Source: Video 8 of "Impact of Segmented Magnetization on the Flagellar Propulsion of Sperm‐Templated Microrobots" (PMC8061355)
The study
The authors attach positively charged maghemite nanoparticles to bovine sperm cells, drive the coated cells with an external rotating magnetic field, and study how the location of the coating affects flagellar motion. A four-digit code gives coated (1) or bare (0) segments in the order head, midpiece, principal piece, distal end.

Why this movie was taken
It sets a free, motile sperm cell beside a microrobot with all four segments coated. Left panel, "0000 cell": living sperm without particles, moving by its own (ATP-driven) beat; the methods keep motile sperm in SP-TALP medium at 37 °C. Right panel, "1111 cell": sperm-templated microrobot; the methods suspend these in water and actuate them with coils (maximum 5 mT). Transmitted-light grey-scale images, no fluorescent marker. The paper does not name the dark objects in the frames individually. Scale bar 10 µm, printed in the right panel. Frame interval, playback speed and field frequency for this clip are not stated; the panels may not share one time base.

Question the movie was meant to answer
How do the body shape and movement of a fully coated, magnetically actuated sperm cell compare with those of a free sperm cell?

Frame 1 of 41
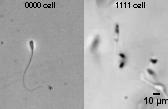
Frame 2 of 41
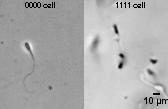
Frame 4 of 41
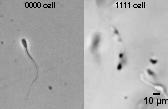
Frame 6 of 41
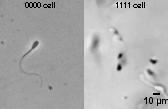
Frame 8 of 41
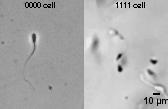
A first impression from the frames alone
The sideways extreme reaches the end cluster first, then the middle cluster, then the neck dot. By eye, the end cluster reaches its extreme on one side near frames 6–7, the middle cluster reaches the same side near 11–14, and the dot behind the head near 21–23. The neck dot is at the opposite extreme near 8–10, roughly opposed to the end cluster. The order continues into the second cycle as far as it is visible. A flat bent body turning rigidly would have parts in phase or in antiphase only; a middle cluster lagging the end cluster by about a fifth of a turn means the body is not planar. It is either a fixed chiral shape rotating as a whole, or a flexible body twisted by torque, which would look like a slow wave running from tip toward head. The notes say only that parts move out of phase. The order would show which end leads under magnetic drive.

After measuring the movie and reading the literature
Coated sperm turns as one twisted shape
In this one clip, a magnet-coated sperm does not beat like a live one: its parts circle together much as one slightly twisted body would, so that seen from the side the tail end reaches the left first, then the middle, then the neck.

A magnet-coated sperm cell is moved by the turning field, so the question is how its parts follow. The first reader saw the end cluster reach the left side first, then the middle cluster, then the dot behind the head.

What cannot be tested comes first. There is one raw clip of one 1111 cell, a turn and a half long, with no frame interval, depth information, field reversal or change of frequency. The cause of the twist is therefore open.

The order is real in this cell. Fits place the left extremes at frames 6.5, 12.2 and 22.2 of a 27-frame turn. The end-to-middle lag stays at 75-81° over dark thresholds, and stationary objects barely move. The middle cluster is a stretch of tail, so its lag depends somewhat on where it is measured.

Each marker also moves along the image's other axis, roughly a quarter turn out of step and in the same sense, as circles do when seen at a tilt. One rotation model explains 97% of the marker motion; a flat body explains 83%. The flat head darkens edge-on about twice per turn. So this cell is not flat, as the reader deduced. The fit is not perfect: the quarter-turn leads range from 77° to 108°, and small flexing is not excluded.

The hope that the order shows which end leads under magnetic drive is not supported. A twisted shape turning as a whole gives an apparent wave either way. A frozen shape and a soft one held by torque and drag look alike at one frequency. A small tailward drift fits a tip-to-head sequence but also a turning chiral body, and rests on 14 overlapping frames.

Two other cells could be tracked, both in Video 7. In the 1101 cell the lower dot lags the neck by 41±1°, the opposite order, and a flat shape fits worse (rms 1.53 against 0.97 px). In the 1011 cell neck and tip are 183±3° apart, as in a flat body. So twist is present in 2 of 3 cells and tip-first in 1 of 3.

The paper reports one-directional, uneven wave propagation in 1111 cells, cites this movie and draws rotation arrows in Figure 6e. Figures 3 and 7 show 1111 shapes and unsigned speeds, not this order. Steady chiral shapes of soft magnetic wires are known from simulation. What remains is a measured order in one published clip, and a caution that a phase slope seen from the side need not be a bending wave.

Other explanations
1. Flat bent body turning rigidly: against, planar rms 0.74 vs 0.30 px; for, it still captures 83% of variance, and the same test finds another cell, 1011, planar from neck to tip (183±3°, free and planar rms both 1.23 px), so flat cells do occur and the test can report one. For this cell about 5%.

2. Frozen chiral shape (about 40%) or elastic twist held by torque (about 40%): the two forms of the best explanation, not separable here. For the first, the paper expects four-segment cells to be the most rigid. For the second, the paper calls the tail compliant and soft magnetic wires can take steady chiral shapes.

3. Travelling bending wave started at the tip: about 10%. For, a tailward drift of +0.55 to +0.68 px per turn in neck, middle and end, against background references of -0.29 and +0.03 px, so about 0.5-1 px per turn. But only 14 frames overlap, the background may lie at another depth, a rotating chiral body would drift too, and the paper's speeds are unsigned (Fig. 7m). Against, a single co-rotation fits nearly all motion and the 1101 cell has the opposite order.

4. Cluster-outline artefact: about 5%. Lag is stable over thresholds and controls are still, but the middle cluster is extended.

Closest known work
Nearest: PMC8061355 (opened, source). Same cells, phase along the tail of 1111 and tip-to-head waves in 0001. Differs: 2D wave analysis, no order for this cell, no rotation-model test. What is left as new is a measured order and a non-planar co-rotation fit for one published clip.

PMC7806091 (opened, passages): simulated soft magnetic nanowires with steady, possibly chiral shapes in rotating fields and head- or tail-forward gaits. Same physics, not coated sperm.

PMC7805997 (opened, passages): rigid randomly shaped magnetic propellers. Same idea of an irregular fixed shape, not sperm.

PMC8571375 (opened, passages): flexible sperm-like nanorobots with phase lag and forward or backward motion set by a precessing field; head-driven.

PMC6214516 (opened, passages): robotic sperm with helical waves when the head wobbles out of plane; head-driven and larger.

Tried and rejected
My own earlier claim that both Video 7 cells are non-planar: rejected. It rested on the 1011 head marker, which hops between head and neck (overlay; y rms 2.5 px); neck and tip alone are planar. With that marker, the 1011 fit is poor (R2 0.75 free, 0.66 planar).
Tip-first as a rule: rejected, 1 of 3 cells.
Head centroid in the main clip: dark-to-bright flips, x amplitude 0.55 px with rms 0.33 px; left out.
Row-wise tracing of the thin tail: residuals mostly 2-4 px.
Fixed-row phase maps of other panels: smooth changes in both directions, but they lost the upper half of the main cell and found no rows in the live cell, so no working live-cell control for wave direction exists.
A first registration script failed on a software option. Frequency and speed: no frame interval.

